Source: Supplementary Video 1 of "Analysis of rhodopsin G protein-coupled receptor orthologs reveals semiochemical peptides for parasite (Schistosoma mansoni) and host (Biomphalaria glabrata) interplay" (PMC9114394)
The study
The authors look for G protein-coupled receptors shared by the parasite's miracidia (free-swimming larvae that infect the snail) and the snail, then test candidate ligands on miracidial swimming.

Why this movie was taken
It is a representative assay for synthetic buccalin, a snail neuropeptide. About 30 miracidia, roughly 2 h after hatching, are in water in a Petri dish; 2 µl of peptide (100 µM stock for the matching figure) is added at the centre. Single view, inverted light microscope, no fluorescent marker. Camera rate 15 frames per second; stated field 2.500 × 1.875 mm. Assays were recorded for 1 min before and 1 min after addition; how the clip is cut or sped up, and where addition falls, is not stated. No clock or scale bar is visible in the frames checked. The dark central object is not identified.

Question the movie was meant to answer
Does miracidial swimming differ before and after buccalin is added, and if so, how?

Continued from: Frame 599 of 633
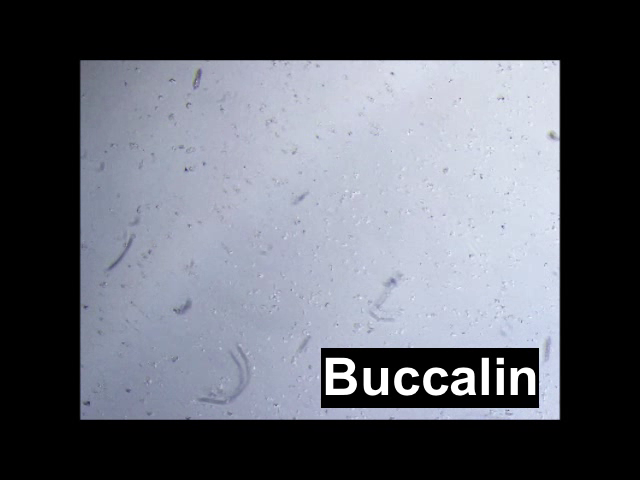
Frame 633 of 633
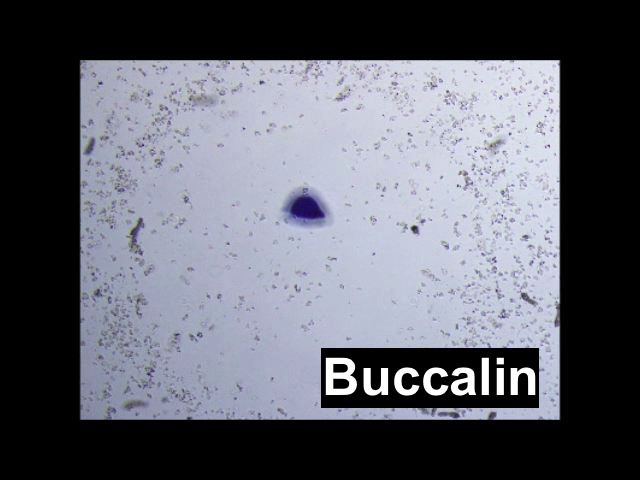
The miracidia still gather around the buccalin delivery site when the dish returns to the ink mark, but they remain free to move through it. A larva in the outer water first swims steadily along a straight path while the dish is still. The outer water crossed on the way back holds only about one to three probable larvae at a time, against roughly eleven to fourteen around the mark. The floor specks then hold still while larvae change places between moments, so cilia are still driving them. Bodies vary from extended to bowed, and a compact dark one about 50 µm across is probably a larva seen end-on or strongly contracted.

At the end about eight to ten remain, mostly along the debris ring, leaving the swept centre nearly empty. One such moment does not show dispersal, but it again argues against homing on the mark.

Overall, before delivery I saw at most five larvae at once, on fast, straight runs; afterwards larvae slowed, turned repeatedly and formed a lasting local crowd. Receptor-driven changes in ciliary beat and muscle tone would explain this, but this dish has no water-only control, so injection effects remain possible.

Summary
Miracidia swim with beating cilia and probably steer by shortening body-wall muscle on one side. A snail cue could hold them locally by making them slow or turn more. Times are frame numbers, because the clip is probably speeded up.

From frames 1 to 221, usually none to two larvae, and at most five, crossed the field in fast, mostly straight runs. Around frames 223–229 a presumed pipette tip reached the centre. By frame 231 it had gone and debris had been swept outward, so buccalin solution had very probably entered the water.

The first larvae back (frames 235–281) moved slowly and doubled back repeatedly. Numbers rose to about nine by frame 315 and thirteen to fifteen by frame 395, and stayed mostly between nine and fifteen through frame 475. Larvae kept changing places, so they were neither trapped nor paralysed.

When the dish was moved (frames 493–617), larvae remained concentrated around the delivery site and sparse in outer water, out to the probable edge of the pool. About eight to ten were at the site at the end.

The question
Yes: swimming differs after the presumed addition, in three ways. Before it, larvae that could be followed covered 0.4–0.75 mm per two frames (median 0.57 mm, 35 steps) and changed heading by about 7° per step. Afterwards, two larvae followed through frames 237–281 covered a median of 0.21 mm and turned by about 70°. An excess of short steps in the crowd (frames 355–395) supports slowing beyond those two. Third, brief passages give way to a lasting local crowd, about ten times the density expected for an even spread.

If the frames before addition are the stated minute, speed fell from about 1 mm/s to 0.4 mm/s. Absolute values are unsure: a scale bar in a companion movie implies a field about a third wider than stated, if the optics were the same.

The movie does not prove that buccalin itself is the cause. In a companion sulfakinin movie, a similar injection swept debris but two larvae at most were seen before or after, so flow alone need not gather larvae, although that dish showed fewer from the start. In other work water did not raise larval numbers [PMC9652980], yet several different peptides at high concentration produced similar slowing and turning, perhaps non-specifically [PMC13026224]. Nothing here identifies a receptor.

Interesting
First, larvae crowded around the site without homing on its centre; at frame 633 most lay near the debris ring. Slowing and turning in already mixed peptide would do this, or a preference for disturbed debris. I am fairly sure of the pattern, unsure of the cause. Tracking every larva with a dyed peptide, a dyed water control and debris-free water would test it.

Second, after addition about a tenth of clear bodies were shorter than 100 µm and up to about a fifth looked bent, against almost none before, although typical length hardly changed. Buccalin might act on body-wall muscle, but tilt and overlapping larvae leave me unsure. High-speed imaging of confined larvae, with and without peptide, could measure muscle shortening and ciliary beat separately.

Third, a companion FMRFamide movie shows a similar crowd, a serotonin movie a smaller one and sulfakinin none. Larvae may have receptors for only some of these ligands, or react to concentration or chemistry. One dish each makes this weak evidence. Testing scrambled buccalin and matched doses, with residence times recorded, would distinguish these.

